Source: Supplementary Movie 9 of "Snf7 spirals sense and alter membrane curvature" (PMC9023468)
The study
The authors use high-speed atomic force microscopy (HS-AFM) to film purified budding yeast Snf7, a protein that polymerises into filaments on membranes. They do so on supported lipid bilayers that are flat, undulated or on a soft support, and ask how Snf7 assemblies and membrane shape affect each other. No cells are present.

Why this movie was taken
It belongs to the experiments that replace rigid mica with a soft support. A lipid bilayer (DOPC:DOPS 6:4) lies on an oxygen-plasma-treated film of polydimethylsiloxane (PDMS, about 10 µm thick). Snf7 alone was added to the fluid to about 3 µM. It is a single greyscale panel of surface topography with no fluorescent markers; brighter normally means higher. The printed clock runs from 1 to 2388 s (about 40 min); whether its zero is the moment of Snf7 addition is not stated. Scale bar 200 nm; the field is about 650 nm wide. The paper does not say what the bright blobs or dark patches are.

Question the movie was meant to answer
What assemblies, if any, does Snf7 form on a bilayer on a soft support, and how do their shape, arrangement and surface coverage behave over time?

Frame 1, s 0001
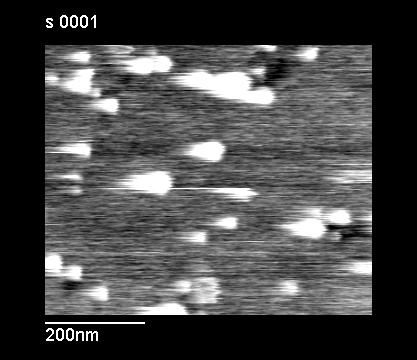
Snf7 is the main filament-forming subunit of yeast ESCRT-III, the machinery that buds and cuts membranes from the inside of their necks, as at the endosome. In other work, soluble Snf7 is held closed; on negatively charged membrane it opens, binds lipid and polymerises side by side and end to end into curved filaments, which on rigid supports wind into flat spirals that press against each other. Here the phosphatidylserine in the bilayer supplies the charge. Neither the usual nucleators nor Vps4, the ATPase that dismantles filaments, is present, so any assembly must start spontaneously and should lack ATP-driven turnover. The soft PDMS tests whether a support that may yield more than mica changes what the polymer builds.

At this moment the membrane carries no recognisable Snf7 filaments, rings or spirals: most of the surface is a low, featureless plain, probably bare bilayer. The tall, scattered blobs, tens of nanometres wide, could be adhering vesicles, lipid or protein aggregates, or bumps in the PDMS; their one-sided tails are scanning lag, not filaments. The few dark patches may be bilayer gaps or dips, or shadows beside tall objects. One lower, textured patch about 50 nm across, near the bottom edge, could be an early Snf7 assembly, but one frame cannot show that.

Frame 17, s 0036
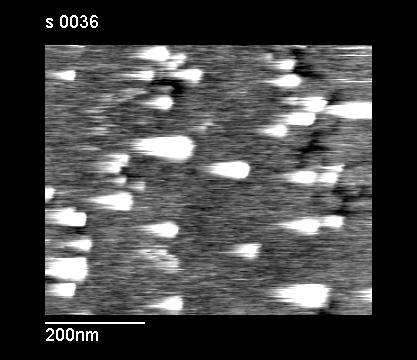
Snf7 has probably already begun assembling, as small, curved polymers on the soft-supported bilayer. Over the first 13 s the textured patch near the bottom edge proves persistent: it stays beside the same tall blob and resolves at times into a low ring about 50-60 nm across. That strengthens the earlier guess of an early Snf7 assembly, and means the first note was too cautious in finding no ring there.

Other low, loop-like objects appear on the open membrane and are gone or elsewhere a few seconds later, often caught only as broken stripes. They are probably small assemblies sliding over the fluid lipid faster than the scan can trace them, though binding and release, or displacement by the tip, would look similar. The resident ring may be pinned by its blob.

By 36 s the blobs form a different pattern, so the field has probably shifted, and coverage cannot be compared. This membrane too carries faint, streaked low patches, but no packed array.

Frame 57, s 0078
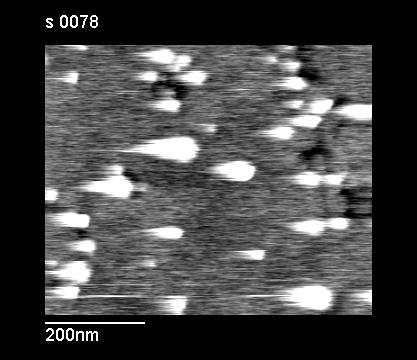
Snf7 still seems to exist here as a few mobile assemblies on mostly bare bilayer, with no sign yet of accumulation. While nearly all the tall blobs hold their places, low, ragged patches turn up on the open membrane at different sites between 45 and 57 s, some drawn out to over 100 nm. At 63 s one reads briefly as a ring about 50-60 nm across beside the right-hand blobs. By 78 s none is recognisable.

The stretched shapes fit small rings or curved filaments diffusing on fluid lipid while the tip scans them, probably paused now and then by obstacles. Binding and release, or tip-driven displacement, remains possible, and I cannot trace one object throughout. Their loss need not mean disassembly; they may have left the field.

One tall blob at the left shifts about 30 nm between 63 and 69 s to join its neighbours, so that one is probably an adhering particle or vesicle rather than a PDMS bump.

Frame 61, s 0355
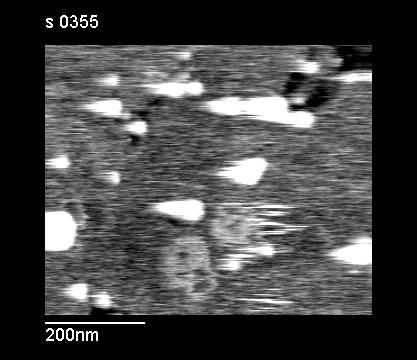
Snf7 has now probably built larger, slower assemblies, and at least one already looks double: a disc about 85-100 nm across with a small central pit shares a common outline with an open ring about 50 nm across at its lower edge. That arrangement would fit one filament winding around two centres, although two assemblies merely touching could look the same in one frame. Another disc touches the first at its upper right. Their outlines hold together from scan line to scan line, so they barely move while being traced, unlike the earlier smeared patches. A pitted disc fits a flat spiral that gained filament around a ring, as Snf7 does on rigid supports, though separate turns are not resolved here.

Streaks beside the cluster probably mark loosely held material, diffusing or dragged by the tip. A faint partial ring borders the large blob at the left edge.

The tall landmarks do not match those at 36-78 s, but they do match those at 1-13 s, displaced together by about 80 nm. The scan has therefore returned to the first patch, which then held only small rings, so material has been added there. The clock jumps from 78 to 355 s, so how the discs formed, by growth in place or by arrival, was not recorded.

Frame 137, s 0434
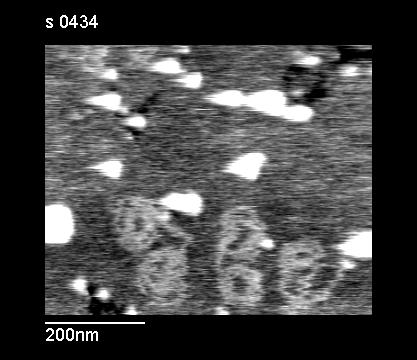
Snf7 discs now come in linked pairs: single filaments run from the rim of one spiral to the rim of another, making spiral doublets. At 379 s a strand follows the flank of two stacked rings and joins them, a similar pair is present at 391 s, and at 406-415 s a strand bridges the open membrane between two discs at lower left. By 434 s the five or six discs in the lower half form three pairs. In the left one, a strand leaves the upper disc toward its partner; the central two share an outer strand; the right two lie within one outline. Most discs are 80-110 nm across with central pits, and curved strands inside some strengthen the flat-spiral reading. A filament that curls up at both ends, or whose free end starts a second spiral, would make such a doublet; I cannot see which occurred.

The tall landmarks mostly hold their places, so this is the same membrane. The pairs remain mobile: discs lie on both sides of the central blob at 367 s and most are below it by 406 s. They probably glide intact over fluid lipid, so the local increase may be arrival as much as new polymerisation. Separate rings about 40-50 nm across also appear briefly at several sites, perhaps young assemblies. Tip pushing could contribute to the movement; bare bilayer still dominates.

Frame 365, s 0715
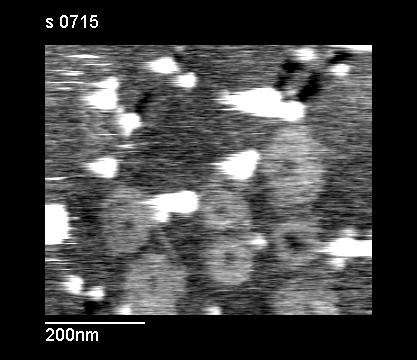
Snf7 spirals now move as tethered doublets, and they are slightly more numerous and probably larger. A left pair and a central pair can be recognised through most of this interval. Their pits stay roughly 90-150 nm apart while each pair turns, slides and changes neighbours, and linking strands reappear whenever partners separate, as at 536, 554, 629 and 706-715 s. The connection seen at 434 s was therefore lasting, as expected if one filament winds into both spirals. By 548 s the two pairs line up as an oblique chain, and by 613 s they lie apart again. A third pair, joined by arcs along its far side, occupies the membrane to the right by 706 s; I cannot tell whether it is the right pair of 434 s.

Five or six discs have become about seven, counting one cut by the lower edge. Several span 100-120 nm and look more evenly filled around a small pit, as expected if filament is added to flat spirals. Motion during a scan could also blur strands and stretch outlines, especially that of the tall upper-right disc, which belongs to the right pair.

Touching discs keep their own pits, so I see no clear fusion. Arrival from outside remains possible, and bare bilayer still separates many discs instead of a packed array.

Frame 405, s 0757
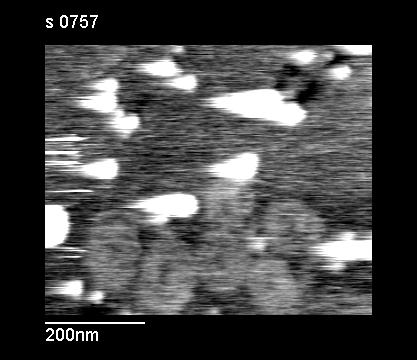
The Snf7 doublets have drawn together into a compact, touching group, mostly by sliding rather than by adding new assemblies. About seven discs become roughly six that I can separate, in three pairs: left, central and right. The membrane beside the upper right blobs, occupied by a large disc at 715 s, is bare again because the right pair has moved down by 724-730 s. The two left spirals also close up: their pits lie about 140 nm apart at 715 s and about 115 nm by 751 s. The left disc moves down first, then its partner comes up against it, leaving only a narrow seam.

That seam persists at 757 s with a fairly straight edge, so the two probably press together without fusing, as spirals do on rigid supports. The link between partners may hold each pair close. Crowding, weak attraction or tip pushing could bring different pairs together. Fainter pits now more likely reflect blurring than filled centres, since they were distinct at 742-748 s.

A thin strand crosses the open membrane between the two left spirals at 715-718 s, and arcs lie in the same gap at 742 s. They are probably the link between the partners, and it disappears from view once the second spiral moves into that gap.

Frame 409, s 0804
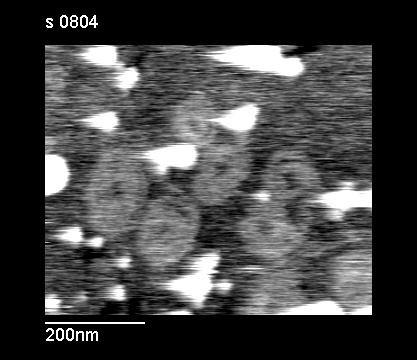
The Snf7 spirals keep their partners while the packing loosens. The scan area has moved about 100 nm down the sample: the tall landmarks shift together, so this is not Snf7 flow. The clock also jumps from 757 to 804 s, so the rearrangement itself was not recorded. Against the landmarks, the left and right pairs stay close to their 757 s places, and the left pair still touches without merging.

The main change is in the central pair. A disc about 90 nm across now occupies the formerly bare gap between the tall central blobs, its partner lies just below, and the membrane in the middle of the group has become bare. Both spirals have probably moved up together by roughly 70-90 nm, still about 110 nm apart pit to pit, as expected for two spirals on one filament; fresh assembly in the gap is possible but less likely. Fluid lipid thus still lets whole doublets move around obstacles.

Pits are distinct again in most discs, supporting blurring at 757 s rather than filled centres. About eight discs are now in view, but the two at the lower edge lie mainly on newly imaged membrane, so the higher count does not show growth. The largest remain roughly 110-130 nm wide.

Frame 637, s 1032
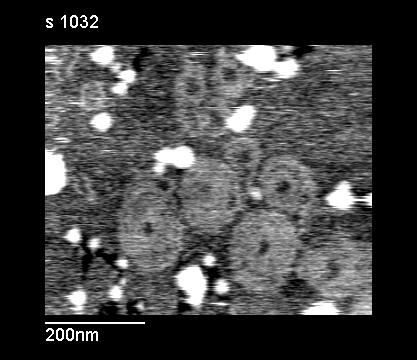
Snf7 is now enlarging an existing spiral while doublets keep travelling as units. The lower right disc gives the best evidence for growth: it stays near the same landmarks and widens from about 100-110 nm at 840-858 s to 140 nm by 993 s, with no visible merger. Polymer addition at its edge is the simplest explanation, though scan stretching adds uncertainty. A strand still links this disc to its smaller partner at 840-858 s, so filament winding in from the link could contribute.

The left pair mainly slides. Between 843 and 879 s it moves some 60-70 nm inward, baring membrane at the left and filling the empty middle. The central pair moves up past the tall blobs onto the upper membrane, where one of its discs still measures about 95 nm at 885 s. The large discs below then crowd together, with narrow seams and separate pits, so pressing without fusion still fits.

From about 990 s the upper membrane holds several smaller rings and discs, 50-70 nm across, where a disc of about 95 nm lay a few seconds earlier. Two of them share one oval outline at 1032 s, so some are doublets too. They may be newcomers, young spirals, or smaller spirals rewound from the filament of the larger disc. Wide areas at upper right still look bare.

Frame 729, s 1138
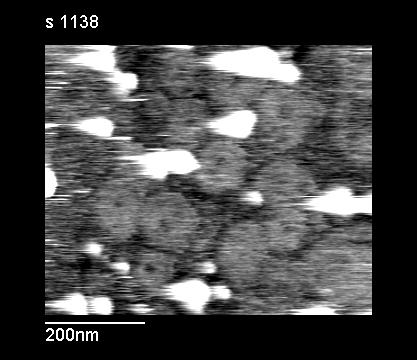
Snf7 is now dividing its material among more spirals, so coverage rises as large discs spawn or give way to smaller ones. The large left disc shows this best. Its outer strand lifts off as an open loop by 1035-1038 s, a ring about 35-40 nm across appears in contact with that rim at 1044 s, and by 1065-1095 s this has become a pitted disc of about 65, then 85 nm beside the large one. A strand still runs between the two at 1092-1101 s. The simplest reading is that a peeled outer turn curled into a second spiral, which then grew and stayed tethered, although a ring arriving and attaching could look alike.

The lower central disc of about 150 nm shrinks at the same site, to about 120 nm by 1074 s and 90 nm by 1089 s, while a ring beside it at 1071-1077 s is followed by a disc of about 80-90 nm. A different large disc already occupied the right edge throughout, so the shrinking one did not simply slide there. It probably unwound its outer turns into the neighbours, though poor tracking near 1080 s hides part of the change.

The upper right, bare at 1032 s, holds discs from 1047 s, with one about 125 nm wide at 1123-1138 s. Blurred tracking hides most other pits by 1138 s, but seams still argue against fusion.

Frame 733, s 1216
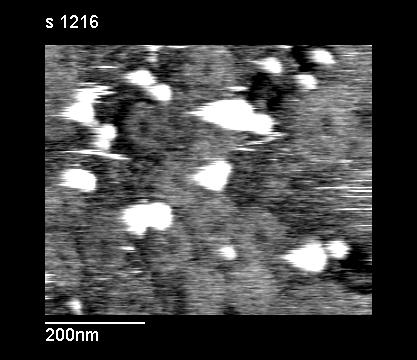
The Snf7 discs are still redistributing across the fluid membrane, closing one gap while opening another. The scan area has moved about 100 nm up the sample and slightly to the right, carrying all the tall landmarks together, so total coverage cannot be compared.

Against those landmarks, the disc right of the small central blob stays almost in place and its pit is distinct again. The membrane below the central-left blob, bare at 1138 s, is now covered, while bare membrane appears where part of the left pair lay. One of the pair probably slid up into the gap, though new polymer could have filled it.

The site of the large upper right disc is now mostly dim, and a pitted disc at least 130 nm wide lies farther up and right. It may be the same disc relocated or another that was already there.

Between the upper left blobs, a pitted disc about 100 nm across may be one of the small upper spirals enlarged, but I did not see it grow.

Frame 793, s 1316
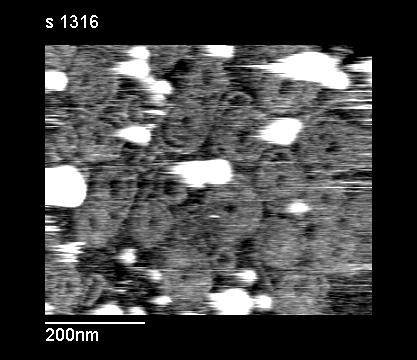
Snf7 assemblies now fill most of the open bilayer, moving from a loose group toward a crowded mosaic. The scan area has moved about 160 nm down and to the left of the sample, so only sites beside shared landmarks can be compared. Right of the central blob, membrane still bare at 1237 s carries a disc by 1246 s; by 1316 s pitted discs occupy this site and the former gap left of that blob. The abrupt arrival favours sliding, but simultaneous filling of several gaps suggests new polymer too.

Sharper outlines fit neighbours restraining motion. Discs about 90-130 nm wide meet along narrow, sometimes straight seams, and one in the upper centre shows concentric strands, strengthening the spiral reading. Rings about 50-60 nm across sit in the spaces between them, perhaps young spirals with little room to grow. Bare patches remain around the lower left blobs.

The 1216 s note probably overread enlargement: by 1237 s the upper left and far right sites hold discs only about 80 and 100 nm wide.

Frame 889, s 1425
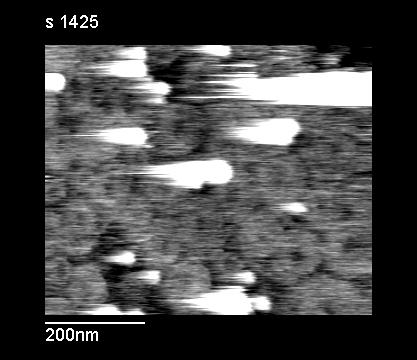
Snf7 spirals have settled into a crowded, largely caged layer, with neighbours limiting the sliding seen earlier. The landmarks show that the scan area is steady, and the discs beside the right-hand blob and the lower central blobs keep their places through most of the interval. At 1372 and 1402-1405 s discs of about 90-120 nm meet along narrow seams around separate pits; several show concentric strands, the strongest evidence so far for flat spirals. Some neighbours are still linked: at 1402 s an outer strand leaves one disc near the right-hand blob and runs on around the next, so doublets survive the packing. Small rings still occupy the gaps, and the lower left patch stays incompletely filled.

The large blob at the left edge disappears between 1349 and 1372 s, and Snf7 discs then occupy its site. It was probably an adhering particle or vesicle; the discs may have slid in or already lain beneath it. The upper right mass also shifts, so it is not fixed PDMS.

Most seams and pits fade by 1425 s, but lengthening blob tails point to poorer tracking, not fusion or disassembly.

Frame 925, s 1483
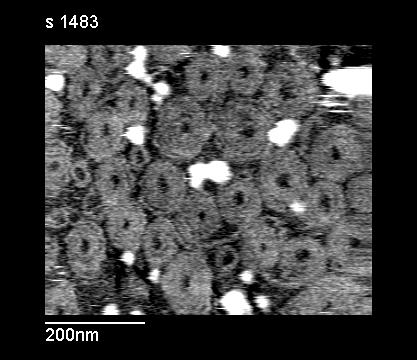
Snf7 now forms a nearly continuous mosaic of individual flat spirals, with each assembly keeping its own centre under crowding. The tall blobs lose their tails by 1483 s, so better tracking explains the sudden clarity, and the spirals uncovered beside the upper right mass need not be new. Separate pits and narrow seams support the earlier reading that the 1425 s fading was neither fusion nor disassembly.

Most discs are about 75-115 nm wide, several with concentric texture. Edges flatten at some contacts, but many outlines stay rounded, suggesting only modest mutual pressure. The disc right of the right-hand blob and the large one beside the bottom blobs stay put, as expected for caged spirals. Discs at lower left, next to open membrane, still rearrange.

Rings about 35-55 nm across occupy gaps; the lower central one was already there at 1455 s, so it is not just a passing fragment. They are probably young spirals short of space, although growth itself is not evident here.

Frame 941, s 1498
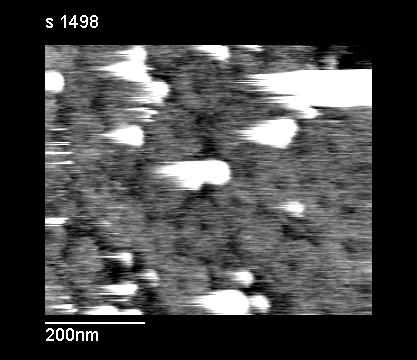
Snf7 keeps a dense layer of spirals, but the layer is more fluid than "caged" implied. Between 1483 and 1489 s, while the tall landmarks hold their places, pitted discs jostle by tens of nanometres. The small ring below the central blob is no longer recognisable at its site by 1486 s, and a neighbouring disc shifts, so that at 1489 s the low gap lies farther right. The ring probably slid away or was squeezed out, though disassembly or uptake into a neighbour cannot be excluded; its persistence up to 1483 s therefore did not mean it was locked in place. Small rings at the left also change positions, while the disc right of the right-hand blob stays roughly where it was.

From 1492 s lengthening blob tails mark poorer tracking, so the loss of pits and seams by 1498 s is not evidence of fusion or disassembly. Faint disc outlines survive at lower left, beside low patches still not filled.

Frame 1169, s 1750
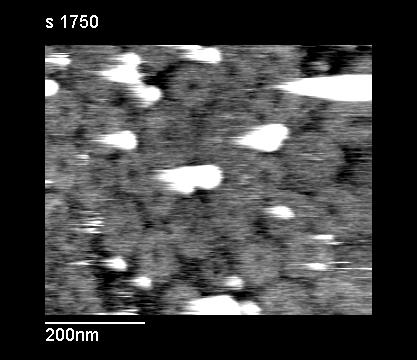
Snf7 coverage now looks close to a plateau: the bilayer stays packed with separate flat spirals, and local sliding continues without an obvious net gain. At 1537-1576 s pits, concentric strands and seams return, confirming that their fading at 1498 s was poor tracking. Most discs are about 80-125 nm wide. One beside the upper left blobs and one right of the right-hand blob keep their sites through most of the interval, probably held by neighbours. The latter is about 120-125 nm at 1537-1576 s, perhaps slightly grown; by 1750 s a low gap borders its far side, so a neighbour there probably slid away or was lost.

The low patch among the lower left blobs remains unfilled, with streaks suggesting loosely held material. The upper right mass shrinks at 1612-1651 s, then looks large again, suggesting loosely attached material. The dark corner above it persists meanwhile, so it is probably not just that mass's shadow; it may be a bilayer gap, where Snf7 would lack lipid to bind.

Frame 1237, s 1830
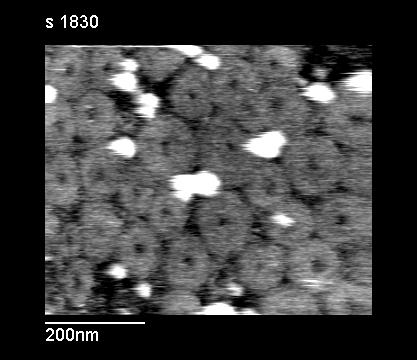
Snf7 keeps the bilayer near full coverage by shuffling spirals among local vacancies, which supports the plateau reading. The low gap beyond the disc right of the right-hand blob shrinks by 1762 s and has become a narrow seam by 1774 s. Such quick refilling favours a neighbour sliding back, though added polymer could contribute. That disc keeps its site and measures about 110-115 nm, so the slight growth suggested in the 1750 s note is not supported.

Shorter blob tails at 1830 s show better tracking, and pitted spirals about 85-125 nm wide, mostly rounded with narrow seams, are distinct again. One now lies clearly below the central blob, where a low gap appeared at 1786 s, and others fill the dim area farther down, so local rearrangement is likely. The lower left patch stays partly open, with a narrower pitted disc at its edge.

The upper right mass resolves into two bodies from 1774 s, fitting loosely attached material. Its dark corner still shows no discs, consistent with a bilayer gap.

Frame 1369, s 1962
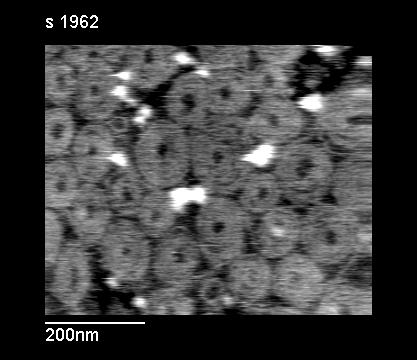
Snf7 now holds the centre of the membrane as a locked mosaic, while spirals beside open patches still rearrange. Allowing for a 25-30 nm drift of the scan area, the four large discs above the central blob pair, the one below it and the one right of the right-hand blob keep their neighbours for over 130 s. That last disc stays near 115 nm, so no net growth shows. Concentric strands are sharp at 1851 s, and separate pits still argue against fusion. The disc above the blob pair is about 100 by 125 nm and straight-sided at its seam, probably squeezed by neighbours.

At lower left, two narrow discs lie side by side until 1917 s; by 1941 s a disc about 100 nm wide occupies much of their site, through replacement, growth or merger.

The body at the upper right edge is absent from 1851 to 1896 s and back by 1917 s, yet the dark corner persists, strengthening the bilayer-gap reading.

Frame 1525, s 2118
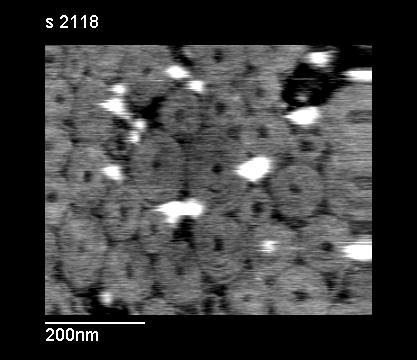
The Snf7 mosaic remains jammed but not frozen, and the coverage plateau holds. After allowing for another 25-30 nm of scan drift, the two large discs above the central blob pair keep their straight seam and separate pits, so contact alone still causes no visible fusion. The disc right of the right-hand blob slips only about 15 nm and stays near 105-115 nm wide. Small rings appear above it at 2040 s, then a pitted disc about 65 nm across persists there; local growth or sliding in would both fit. The small ring among the upper left blobs barely changes, perhaps because neighbours deny it room.

At the lower left, an elongated disc about 100 by 140 nm now spans much of a site shared by separate discs, through growth, displacement or merger.

The dark corner holds a persistent low patch that reads as a ring about 45 nm wide at 2040 s. If this is Snf7, some bilayer lies there, so the earlier gap reading was too confident.

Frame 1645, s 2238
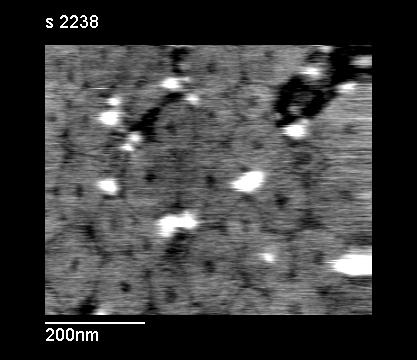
Snf7 spirals stay packed in the plateau layer, with most movement confined to slight jostling beside open space. Allowing for about 25 nm of scan drift, the two large discs above the central blob pair and the elongated lower left one keep their sites and separate pits. Seams look softer at 2238 s, but persistent pits argue against fusion.

Between the upper left blobs, a low gap lengthens early and persists as a crescent over 100 nm long, so a neighbouring spiral probably shifted or lost part of its rim. The small ringed disc above the one right of the right-hand blob persists without clear enlargement, fitting a young spiral denied room, although scarce free Snf7 could also limit it.

In the dark corner, a ring or disc about 50 nm wide recurs beside the same blob. This further weakens the bilayer-gap reading: the corner is probably exposed bilayer holding a small Snf7 assembly, though direct adsorption to PDMS cannot be excluded.

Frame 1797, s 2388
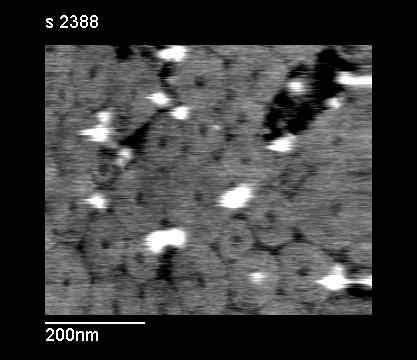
Snf7 ends the recording as a dense, stable mosaic of flat spirals, with local adjustment but no visible net growth or disassembly. After allowing for about 40 nm of scan drift, the two large discs above the central blob pair and those at lower left and right of the right-hand blob keep their sites and separate pits. Without Vps4, this persistence is expected, though subunit exchange would be invisible.

Small spirals also persist without clear enlargement: one about 65-70 nm across, with concentric texture, between the right-hand blob and the blob pair, and a fainter ring below the upper left blobs. Crowding or scarce free Snf7 could limit them. Vacancies remain: the upper left crescent shortens slightly, while a narrow gap below the blob pair becomes clearer.

In the dark corner, the ring loses definition after 2238 s, leaving changing low specks, so my reading of a small Snf7 assembly on exposed bilayer was too firm; a bilayer gap holding loose material fits equally well.

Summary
Snf7 polymerises on charged membrane and, in other work on rigid supports, winds into flat spirals. Here, without nucleators or Vps4, the bilayer starts almost bare (1 s), with one probable small ring and soon a few fleeting, mobile patches. By 355-434 s, pitted discs about 80-110 nm wide gather loosely, and strands join them in pairs: they are spiral doublets, probably one filament wound around two centres. Partners stay together, roughly 90-150 nm apart pit to pit, while the pairs glide, turn and regroup (434-885 s). One spiral grows from about 100-110 to 140 nm (840-993 s). Large discs later spawn or give way to smaller ones: a loosened outer strand precedes a second, tethered spiral (1035-1101 s). Between 1246 and 1316 s the spirals crowd, and by 1483 s they tile most of the membrane, many showing concentric strands. Movement then shrinks to jostling near vacancies, and coverage holds to 2388 s without visible net growth, fusion or disassembly.

Most tall landmarks at 1 s recur, displaced together, at 355, 715, 1216 and 2388 s, so the large rise in coverage is real on that membrane. Only the 36-78 s frames show another patch.

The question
Snf7 forms flat spirals, first as mobile, filament-linked doublets (355-885 s) with smaller rings beside them. Coverage rises to a crowded mosaic of mostly 80-125 nm spirals (1316-1483 s), then plateaus with local rearrangement (1750-2388 s). A shared strand at 1402 s shows that some links survive crowding; elsewhere seams hide them. Contacts flatten some edges, but most spirals stay rounded and keep their own centres (1483, 1851, 2388 s). The movie answers clearly for shape, pairing, arrangement and coverage. It answers only partly how coverage rises, because arrival, growth and rewinding are hard to separate and several intervals were not recorded, and whether lack of space or of free Snf7 stops it. It cannot show that softness matters: it contains no rigid control, and the study's movie on mica also shows doublets under uncrowded conditions. I saw no clear membrane deformation beneath the spirals.

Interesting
Doublets may arise when a filament curls at both ends, or when an outer turn peels off and winds into a new spiral. The second route is suggested at 1035-1101 s. Confidence is high for the links, moderate for the route; faster, smaller scans of one isolated spiral would show where the second centre starts.

Whole doublets appear to glide and then jam. Lateral mobility could let ESCRT-III assemblies gather without rebuilding. I am fairly confident of movement, less of its cause; vary tip force and scan rate, or track labelled Snf7 by TIRF microscopy.

Small rings persist beside large spirals with little enlargement (1483-2388 s). Neighbours may block growth, or free Snf7 may be depleted. Confidence is moderate for persistence, low for cause; add fresh Snf7, or clear neighbours with the tip and watch for growth.

Dark sites in the upper right and among the upper left blobs are already visible at 715 s, the former at 1 s, and stay unfilled at 2388 s. They are perhaps bilayer defects, so the late "crescent" was probably not made only by a spiral shifting. Confidence is moderate, because tall neighbours can cast false lows; test with labelled lipid, reversed scan direction and force curves.

